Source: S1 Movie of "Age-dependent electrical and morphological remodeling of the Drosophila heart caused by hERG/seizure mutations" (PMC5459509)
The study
The authors ask what the potassium channel gene seizure (sei), the fly homolog of human hERG, does in the adult heart. They film beating hearts, record their electrical activity, stain their muscle and measure gene expression. The fly heart is a linear tube made of a single layer of muscle cells.

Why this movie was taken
To compare the beating of control and sei mutant hearts directly. Hearts are exposed by dissection in oxygenated artificial hemolymph (semi-intact preparation, no nerve input), where they beat spontaneously. The images are greyscale camera views with no fluorescent marker described. Three panels are stacked: top, a wild-type Canton-S heart (labelled Wt); middle and bottom, two different sei ts1 mutant hearts (labelled seizure/hERG). The labels are missing from the first frame. All flies were 1 week old. The clips are described as 15 s long; no clock is printed. Scale bars 100 µm.

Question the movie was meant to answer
How do the rate, regularity and extent of heart wall movement compare between the control heart and the two mutant hearts?

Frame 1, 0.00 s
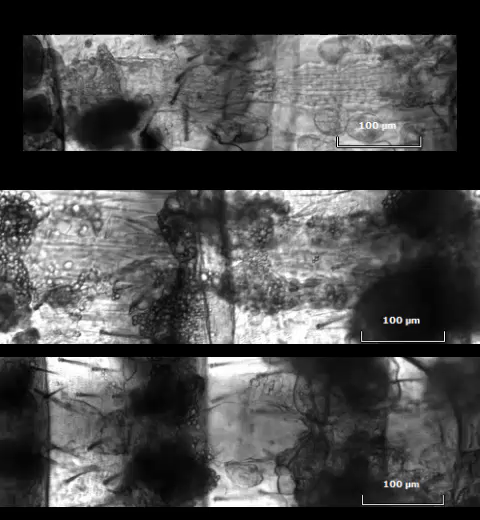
The adult fly heart is a muscular tube, one cell layer thick, that pumps hemolymph along the dorsal midline of the abdomen. Its cardiomyocytes generate their own rhythm, so the dissected hearts can beat without nerve input. In insect heart muscle, calcium entry drives depolarization and contraction, then potassium currents repolarize the membrane and let the wall relax and the lumen refill. Sei, the fly hERG channel, is expected to contribute to that repolarization. Losing its function could therefore prolong contraction or make beats irregular, and comparing wall movement in these three hearts probes this.

In the control, the tube runs lengthwise between rounded cells, probably pericardial nephrocytes, and the fine lengthwise lines along it are probably the ventral longitudinal muscle fibres. Similar fibres cross the first mutant heart, flanked by droplet-filled fat body. The second mutant's tube is exposed mainly in the clear stretches between opaque tissue, so its wall movement will be readable only there. Transmitted light shows structure but not voltage or calcium, so wall motion is our only readout of excitation. One frame cannot tell whether each heart is contracted or relaxed, and differences in apparent width may reflect beat phase, the region exposed or anatomy rather than genotype.

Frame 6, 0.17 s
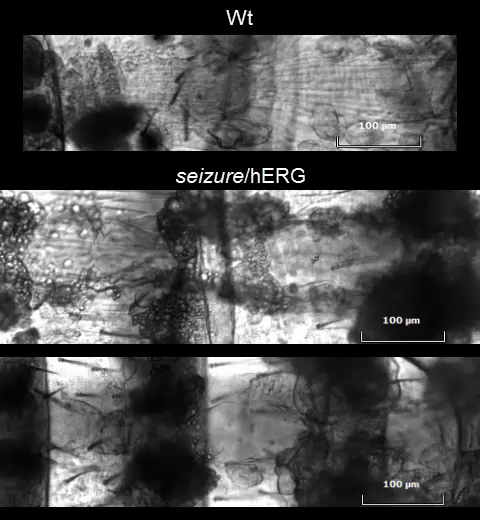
The control heart is finishing a contraction and refilling. Its wall starts to spread by about 0.07 s and keeps widening: the lengthwise fibres fan apart, and the tube margins move outward toward and over the flanking nephrocytes. Potassium efflux has probably repolarized the cardiomyocytes, calcium has been cleared and cross-bridges have released. Elastic recoil and the tethering alary muscles then probably pull the wall open.

The first mutant begins at rest rather than contracted: its wall is still until about 0.10 s. Its other visible segment, on the far side of the fat body, then stirs, and by 0.13 s the clear stretch springs wide, pushing the flanking fat body apart. A still wall that opens this abruptly is probably being inflated by hemolymph pushed along the tube from a hidden, contracting part, although fast recoil from residual tension is possible. By 0.17 s the clear stretch is wide, so its wall is compliant.

The second mutant's wall shows no visible movement. It could be held contracted or resting in a long diastole, and 0.17 s is too short to call it arrested.

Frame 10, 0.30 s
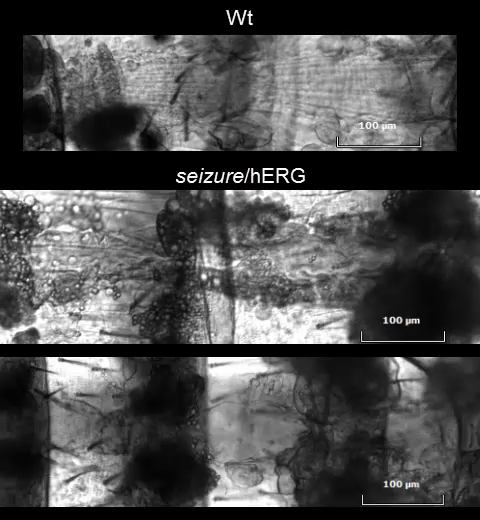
The first mutant heart completes its first contraction as an ordered sequence. Its neighbouring visible segment draws in first, its upper margin folding by about 0.20 s while the clear stretch is still wide. The clear stretch then narrows quickly from about 0.23 s and more slowly to 0.30 s; its lower margin folds into a wavy edge, and the fat body along it is drawn toward the midline. Calcium entry has probably switched on actomyosin in the circular myofibrils, segment after segment, as excitation travels along the tube. The opening just before was therefore probably passive filling ahead of this wave. This is one beat, not an early second one, so it says nothing yet about re-excitation or rate.

The control stays in diastole: its margins creep slightly further over the flanking nephrocytes, suggesting late, slow filling.

The second mutant's wall still does not visibly move after 0.30 s, which remains compatible with either a long pause or sustained contraction.

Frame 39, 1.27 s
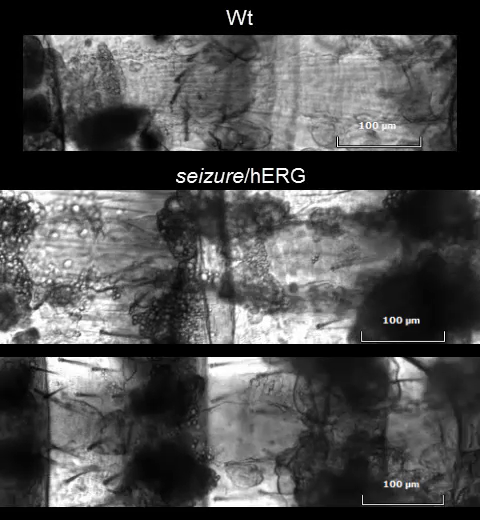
The control heart completes a brief, full beat. It stays open to about 0.6 s, is clearly narrowed at 0.80 s with both margins inside the flanking nephrocytes, and has refilled by about 0.94 s. It does not contract again by 1.27 s, but one segment stays wider than in its ordinary diastole, so it is probably holding extra hemolymph. Short contraction followed by prompt relaxation suggests that repolarization and calcium removal are efficient.

The first mutant recovers its resting shape by about 0.5 s, then holds still until about 1.2 s; by 1.27 s its clear central stretch has opened again. The two openings are about 1.1 s apart, so this heart is not beating fast. The still interval is most simply a long diastole, with the opening a filling phase at the start of each beat. Sustained partial contraction, as weak repolarization could cause, is not yet excluded.

The second mutant is not arrested: from about 0.73 s its margins sharpen around a clear, lens-shaped stretch, then largely return by 1.10 s. The direction remains uncertain, but its wall moves after a long quiet period.

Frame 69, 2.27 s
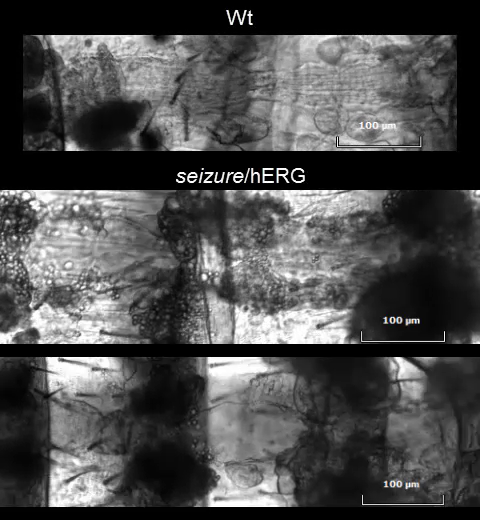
The control heart is cycling steadily. It is narrowest near 1.50 s, has refilled by about 1.9 s, and is strongly contracted again at 2.27 s, its walls drawn in to uncover the nephrocytes. With the earlier beat at 0.80 s, contractions come about every 0.7 to 0.8 s, each followed by prompt relaxation.

The first mutant repeats its earlier sequence about 1.1 s later: its clear stretch is wide at 1.27 s, the walls and fat body are drawn in by 1.44 s, and the tube is back near its resting width by 1.60 s, then holds still until about 2.27 s. The neighbouring segment folds inward while the clear stretch is still wide, so the two contract in turn. The hold is probably ordinary diastole, with displaced hemolymph briefly distending the clear stretch in each beat; incomplete relaxation, as weak repolarization could produce, remains possible.

The second mutant's clear stretch becomes lens-shaped again at 1.77 s, about 1 s after its last event, so it too has recurrent, brief excitation. Two events cannot establish regularity.

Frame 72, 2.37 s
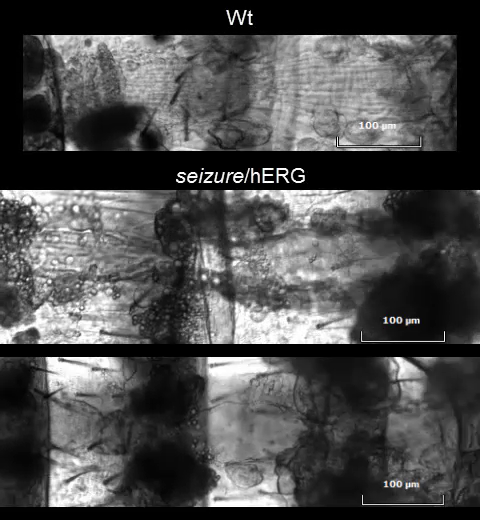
The control heart is relaxing and refilling. Its lengthwise fibres fan apart and its margins spread back over the flanking nephrocytes within about 0.1 s, so calcium removal and repolarization again end contraction promptly.

The first mutant leaves its long hold and starts its cycle again. The neighbouring segment stirs first, widening slightly at 2.27 s, and the clear stretch opens almost fully one frame later, by 2.31 s, pushing the fat body aside. By 2.37 s the neighbour has drawn in with folded margins, while the clear stretch is still wide, its upper edge starting to buckle inward. Because both segments fill before either contracts, the first hemolymph probably comes from a hidden part of the tube beyond the neighbour, which then adds its own volume as it contracts; sudden release of residual tension remains possible. Openings near 0.1, 1.2 and 2.3 s suggest a slow but so far fairly regular rhythm.

The second mutant stays quiet, consistent with its long gaps between events.

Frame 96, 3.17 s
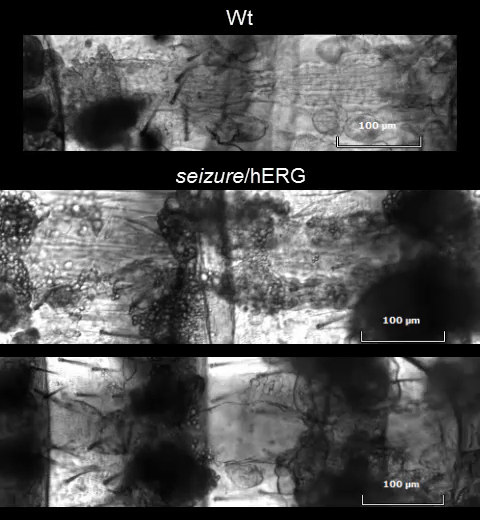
The first mutant closes its clear stretch and enters another long hold. Its walls and fat body move inward between 2.37 and 2.64 s, then stay almost still through 3.17 s. Meanwhile the neighbouring segment, contracted and folded at 2.37 s, re-expands by about 2.64 s and stays open. That weakens the idea of sustained contraction during the hold, at least for this segment. The hold is more likely diastole, with the clear stretch briefly distended by displaced hemolymph during each beat, although persistent local tension there remains possible.

The control stays relaxed from 2.51 to 3.04 s, then contracts by 3.17 s, its fibres bunching and the nephrocytes uncovered. This beat comes about 0.9 s after the last, so its rhythm varies slightly. The end of the tube beside the large opaque mass narrows first, while the opposite end is still filling, so a contraction wave is passing along the wall.

In the second mutant, the margins again outline a lens-shaped stretch at 2.91 s and have mostly recovered by 3.17 s. Events near 0.75, 1.77 and 2.9 s suggest slow, roughly regular, brief events with small wall excursion. Whether each is local contraction or passive filling is not yet clear.

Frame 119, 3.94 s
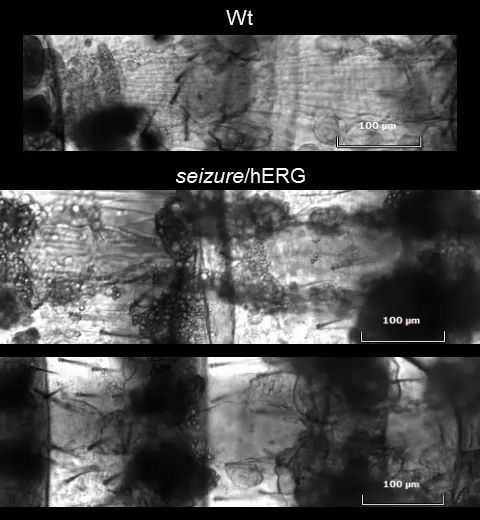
The first mutant heart breaks its regular rhythm: its long hold continues almost motionless through 3.81 s, and the clear stretch opens again only by about 3.9 s. Earlier openings came about 1.1 s apart, but this one comes roughly 1.6 s after the last, so the fairly regular rhythm seen up to 2.37 s has not lasted. The neighbouring segment stays broad during the wait and is drawn in with a folded edge at 3.94 s. That favours a lengthened diastole, with delayed pacemaker firing or a failed beat, over prolonged contraction, at least in that segment. Weak sei current could make excitation unstable, but one long interval cannot establish this.

The control has largely refilled by about 3.4 s, its margins back over the nephrocytes, and stays open through 3.94 s, again showing prompt relaxation.

The second mutant finishes its small recovery over about half a second and then rests, now about 1 s after its last event, consistent with its slow rhythm.

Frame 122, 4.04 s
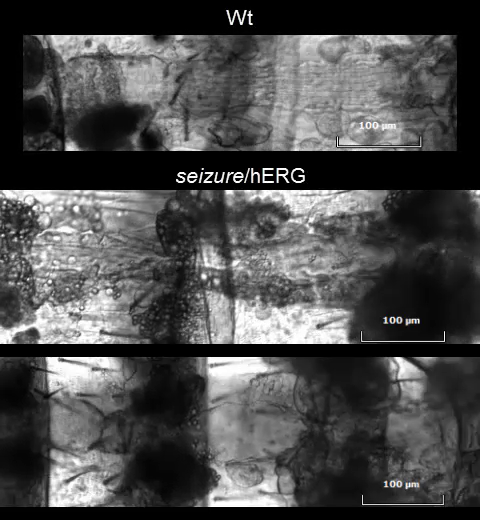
The first mutant's clear stretch is contracting after its brief opening. Between 3.94 and 4.04 s its walls close inward, carrying the fat body toward the midline, and the lower margin buckles into a wavy edge. The neighbouring segment, already drawn in at 3.94 s, stays narrow and folded, so contraction of the two segments overlaps. This fits a wave of excitation reaching the neighbour first and the clear stretch slightly later, with displaced hemolymph filling the stretch in between. After the long pause, the mutant muscle can still produce a quick, substantial contraction.

The control begins a beat by 4.01 s and is clearly narrowed by 4.04 s, about 0.9 s after the last. This time the end away from the opaque mass contracts first, the opposite order to the beat near 3.1 s, so its wave has probably reversed. Insect hearts, including Drosophila's, are known to alternate between anterograde and retrograde beating [PMC2944847].

In the second mutant, the small stretch becomes lens-shaped again at 4.04 s, nearly 1.2 s after its last event. The larger stretch beside it has not yet clearly moved; one frame is too short to tell a delay from a failure.

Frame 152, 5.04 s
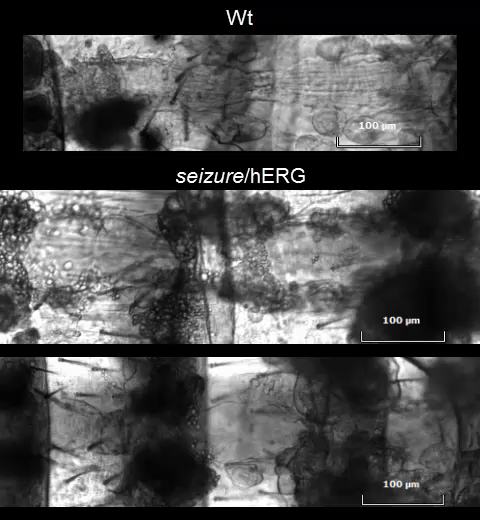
The first mutant heart returns to its usual timing after the long pause. Its clear stretch and neighbouring segment relax to resting shape by about 4.3 s and stay almost motionless through 4.88 s. By 5.04 s the clear stretch has opened, pushing the fat body outward, about 1.1 to 1.2 s after its previous opening. The long gap has therefore not, so far, led to lasting slowing. The neighbour is still broad as the stretch opens, as at 2.31 s, so its contraction cannot start the filling; a hidden part of the tube beyond it is the likelier source.

The control refills within about 0.3 s, rests, then contracts again from about 4.9 s, its nephrocytes uncovered at 5.04 s. Its intervals have lengthened from 0.7 to 0.8 s to about 0.9 s, still shorter than this mutant's.

In the second mutant, the larger stretch follows the small one within a frame, at 4.08 s. Its rounded end bulges outward while the side margins sharpen and barely shift. Both outlines then fade over several tenths of a second, more like a slowly emptying tube than a full contraction. The heart then rests, with no new event by 5.04 s.

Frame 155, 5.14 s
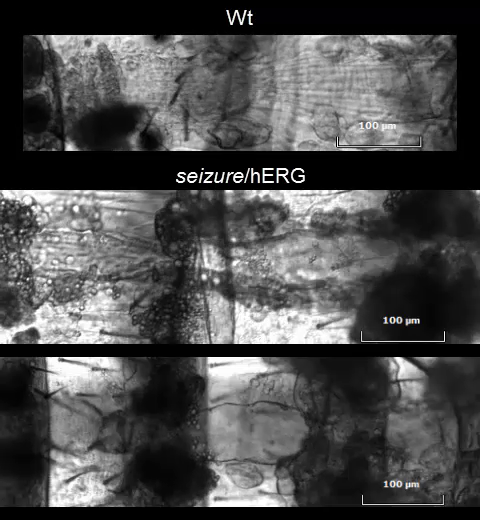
The second mutant heart has another event, and both of its exposed stretches respond. From about 5.08 s the small stretch becomes lens-shaped, and within a frame the larger one gains sharp, wavy margins and a rounded, bulging end, about 1 s after the last event. The side margins hardly shift, and nearer the opposite end they draw in only slightly, so there is little squeeze. This could be weak systole in part of the wall with hemolymph distending the rest; the near-simultaneous movement may be pressure rather than conducted excitation.

The first mutant's neighbouring segment draws in first, its margins folding by 5.11 s while the clear stretch is still wide. By 5.14 s the clear stretch is starting to close, carrying the fat body inward at its near end. This repeats the staggered order proposed at 4.04 s, consistent with a conducted wave and a brisk contraction.

The control relaxes over the same 0.1 s, its fibres fanning apart as its margins spread back over the nephrocytes, so its systole again ends promptly.

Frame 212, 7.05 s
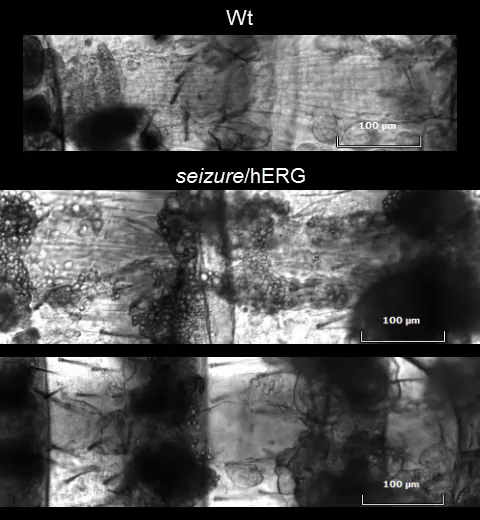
The control beats twice in this interval while each mutant beats once, so both mutants are slower here. The control contracts at about 5.78 and 6.75 s, each time drawing its margins in to uncover the nephrocytes, and relaxes within about 0.3 s. Its intervals are about 0.8 and 0.9 s, so wild-type rhythm also varies a little. After the first beat one segment stays wider than usual until the next, as it did near 1.1 s, probably retaining extra hemolymph.

The first mutant's beat starts near 5.95 s, about 0.9 s after the last, its shortest interval so far. At 6.08 s its neighbouring segment is narrow and folded and the clear stretch sharply outlined. It is back at rest by 6.41 s and stays quiet through 7.05 s.

The second mutant's next event starts near 6.35 s, nearly 1.3 s after the last, with sharp margins in both stretches. Its outlines are still fading at 5.48 and 6.75 s and settle only about 0.3 s later. This slow tail could reflect delayed repolarization, slow calcium removal or passive emptying of a distended tube.

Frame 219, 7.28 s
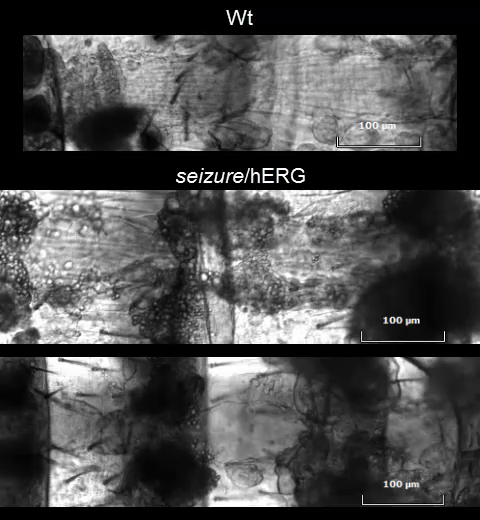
The first mutant heart ends its pause and starts a new cycle. Its wall holds still through 7.25 s, then at 7.28 s the neighbouring segment stirs, its fibres blurring and spreading, while the clear stretch has only just begun to shift. The previous cycle began near 5.95 s, so this one lasts about 1.3 s, a little longer than this heart's usual timing. The neighbour has not yet drawn in, the same order seen at 2.31 and 5.04 s. This supports early filling by hemolymph, probably pushed from a hidden, already contracting part of the tube beyond the neighbour, before excitation reaches the visible wall.

The control stays relaxed, its margins resting over the nephrocytes about 0.5 s after its last beat. The second mutant also rests, nearly 0.9 s after its last event, with no visible twitch in either stretch. Neither heart shows extra contractions during this pause, so the quiet wall gives no sign of instability here, although small voltage fluctuations would be invisible.

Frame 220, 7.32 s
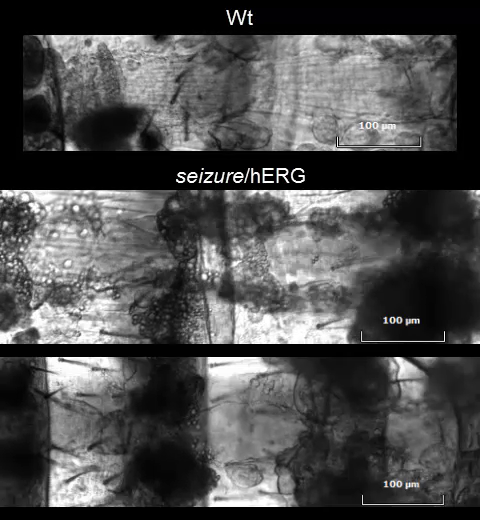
The first mutant's clear stretch fills abruptly. In about 0.03 s its walls and the attached fat body move outward on both sides, exposing a broad, smooth lumen region where fat droplets had overlapped the tube at 7.28 s. The neighbouring segment's fibres shift too, with its lower margin straightening, but it remains broad and has not yet folded inward.

Opening this fast, from a wall that had been still, suits a pulse of hemolymph pushed in from the hidden part of the tube better than slow diastolic filling. A sudden release of residual tension could look similar, since neither pressure nor flow is measured. Either way, the mutant wall still stretches readily, so this segment is not stiffly locked in contraction.

The control and the second mutant stay at rest, with no visible wall movement.

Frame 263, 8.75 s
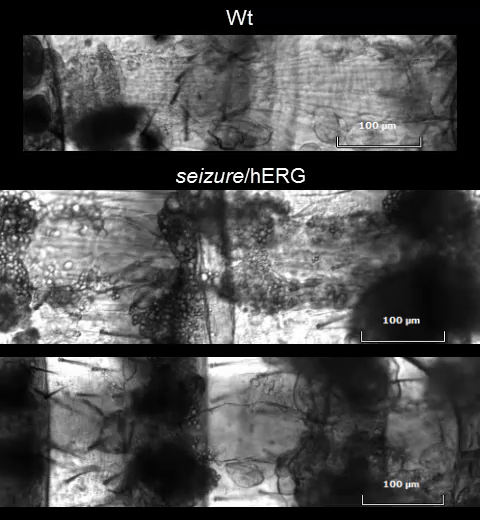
The first mutant heart has paused again. Its distended clear stretch closes by 7.55 s, drawing the fat body inward, and reaches its resting shape by 7.78 s, then the wall stays still until about 8.75 s, when the neighbouring segment just begins to stir. No new filling of the clear stretch follows for over 1.4 s, longer than its usual 1.1 to 1.2 s cycle. With the 1.6 s cycle before 3.94 s, this now looks like a recurring irregularity. The neighbour stays broad and relaxed throughout, which favours a delayed or failed beat over sustained contraction, perhaps because weakened repolarization slows recovery of excitability.

The control stays open until about 7.5 s, contracts by 7.65 s, refills by about 7.8 s, contracts again at 8.52 s and is refilling by 8.75 s. Its cycles of about 0.9 s vary far less.

In the second mutant, the margins sharpen near 7.45 s, then fade. They sharpen again in both stretches at 8.75 s, about 1.3 s later, consistent with its slow rhythm.

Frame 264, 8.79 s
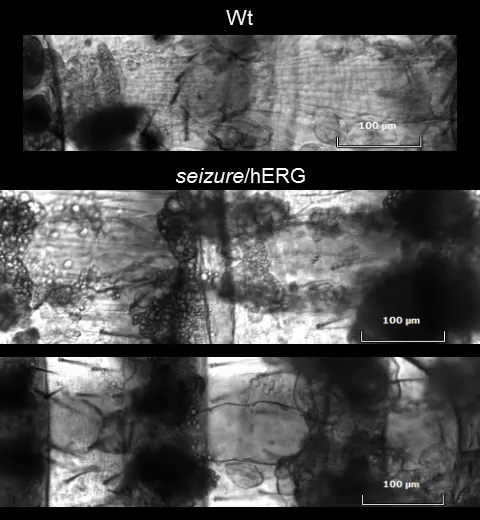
The first mutant heart ends its second long pause with another abrupt filling. Within about 0.03 s its clear stretch opens, pushing the fat body outward on both sides, while the neighbouring segment stays broad and has not folded. This comes nearly 1.5 s after the opening at 7.32 s, against a usual 1.1 to 1.2 s, so the lengthened cycle is confirmed. The filling probably again comes from a hidden part of the tube beyond the neighbour. It looks as brisk as before, which suits a delayed or missed pacemaker beat better than a weakening wall.

In the second mutant, the event seen at 8.75 s develops: both stretches gain sharper outlines and rounded ends, though the side margins barely move. That rounding probably reflects brief distension by displaced hemolymph, as in the first mutant, rather than a full contraction of these stretches.

The control changes little as it finishes refilling.

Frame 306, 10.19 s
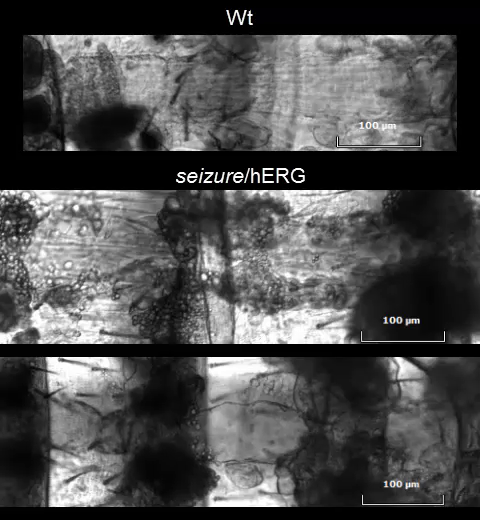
The first mutant heart enters another long diastole. Its clear stretch has mostly closed by 9.02 s, with the fat body drawn back toward the midline, and then the wall stays still to 10.19 s while the neighbouring segment remains broad. That is about 1.4 s after the last opening with no sign of a new cycle. Its recent cycles are all longer than its early ones, so this rhythm may be slowing rather than merely skipping single beats. The relaxed neighbour again points to delayed or failed excitation more than to sustained contraction.

The control contracts fully at 9.49 s, refills by 9.72 s and is drawing its margins in again by 10.19 s, so it beats clearly faster here than either mutant.

The second mutant's sharp outlines fade by about 9.2 s. It then has one more event at 10.02 s, nearly 1.3 s after the last: both stretches sharpen and the larger one's end bulges as before, and its margins are still recovering at 10.19 s. Its rhythm is slow but holds to this point.

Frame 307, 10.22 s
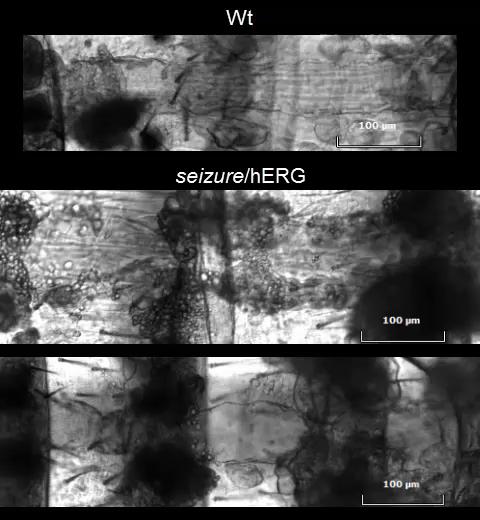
The control heart goes into systole along its whole visible length. Narrowing, just under way at 10.19 s, is clear on both margins by 10.22 s. The lengthwise fibres bunch into sharper lines, and the nephrocytes beside the tube are uncovered. Such fast movement along more than 300 µm of tube suggests that excitation spreads rapidly between coupled cardiomyocytes, probably with calcium entry switching on their circular myofibrils almost together. This beat follows the last by about 0.8 s, after an interval of about 0.9 s, so the control's cycle length varies only a little.

The first mutant heart does not move, about 1.4 s after its last filling began.

The second mutant's margins are still sharp about 0.2 s after its last event and change little in this single frame step. They are part-way through the slow return seen after its earlier events, so the wall is relaxing or emptying slowly rather than simply resting.

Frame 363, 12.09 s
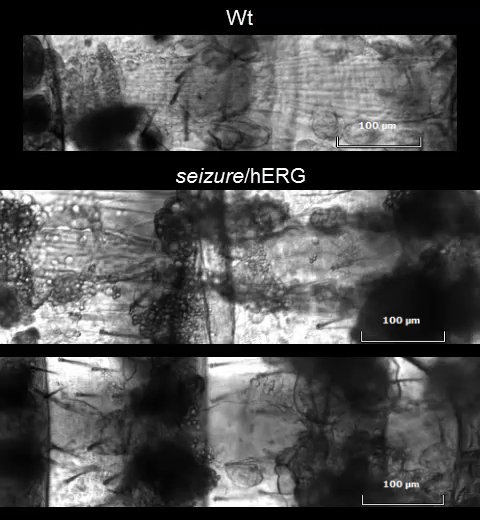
The first mutant heart has just restarted after a pause of about 3.2 s, by far its longest, so its lengthening cycles lead into a real, temporary arrest. Its clear stretch and neighbouring segment hold almost motionless until about 11.96 s. By 12.09 s the stretch is wide open with the fat body pushed aside, while the neighbour is drawn in with a folded upper edge. The neighbour stayed broad throughout the wait, which favours a diastolic pause from failed pacemaker firing or blocked conduction over sustained contraction. The brisk restart suggests that excitation failed, not the contractile machinery. Weak sei current could destabilize recovery between beats, but this is inference.

The control refills by 10.52 s, beats near 11.1 and 11.9 s, and is almost refilled again at 12.09 s, so it keeps cycling during the mutant's arrest.

The second mutant's margins fade to rest by about 10.7 s, and no further event follows. By 12.09 s it has been quiet for about 2 s, longer than any earlier gap, so it too is now pausing.

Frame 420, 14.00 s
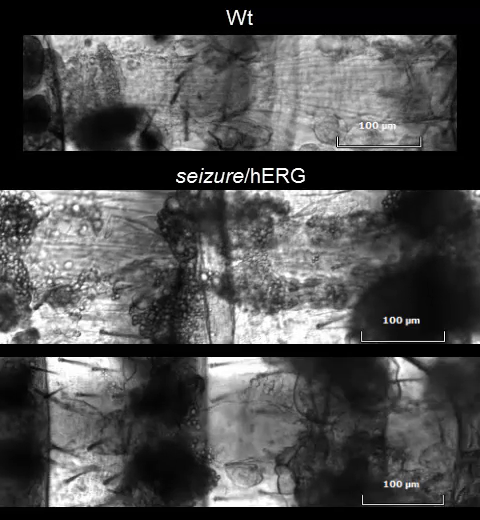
The first mutant heart slips back into arrest after a single beat. Its clear stretch and the fat body close inward by 12.43 s, the neighbouring segment broadens again, and both then stay almost motionless through 14.00 s. That is about 2 s since its last filling began, following the 3 s pause, so the 12.09 s restart did not restore a steady rhythm. The broad neighbour again favours prolonged diastole over sustained contraction; weak sei current may destabilize excitability, but failed pacemaking or conduction cannot be separated by motion alone.

The second mutant is in a longer arrest: it has had no beat for almost 4 s, against an earlier cycle of about 1.2 s. The end of its larger stretch continues to narrow very slightly and slowly, so the wall is probably still relaxing or emptying, and the image is unlikely to be a held frame.

The control keeps its rhythm through both arrests, contracting near 12.9 and 13.8 s, and is relaxed at 14.00 s with its margins spread over the nephrocytes.

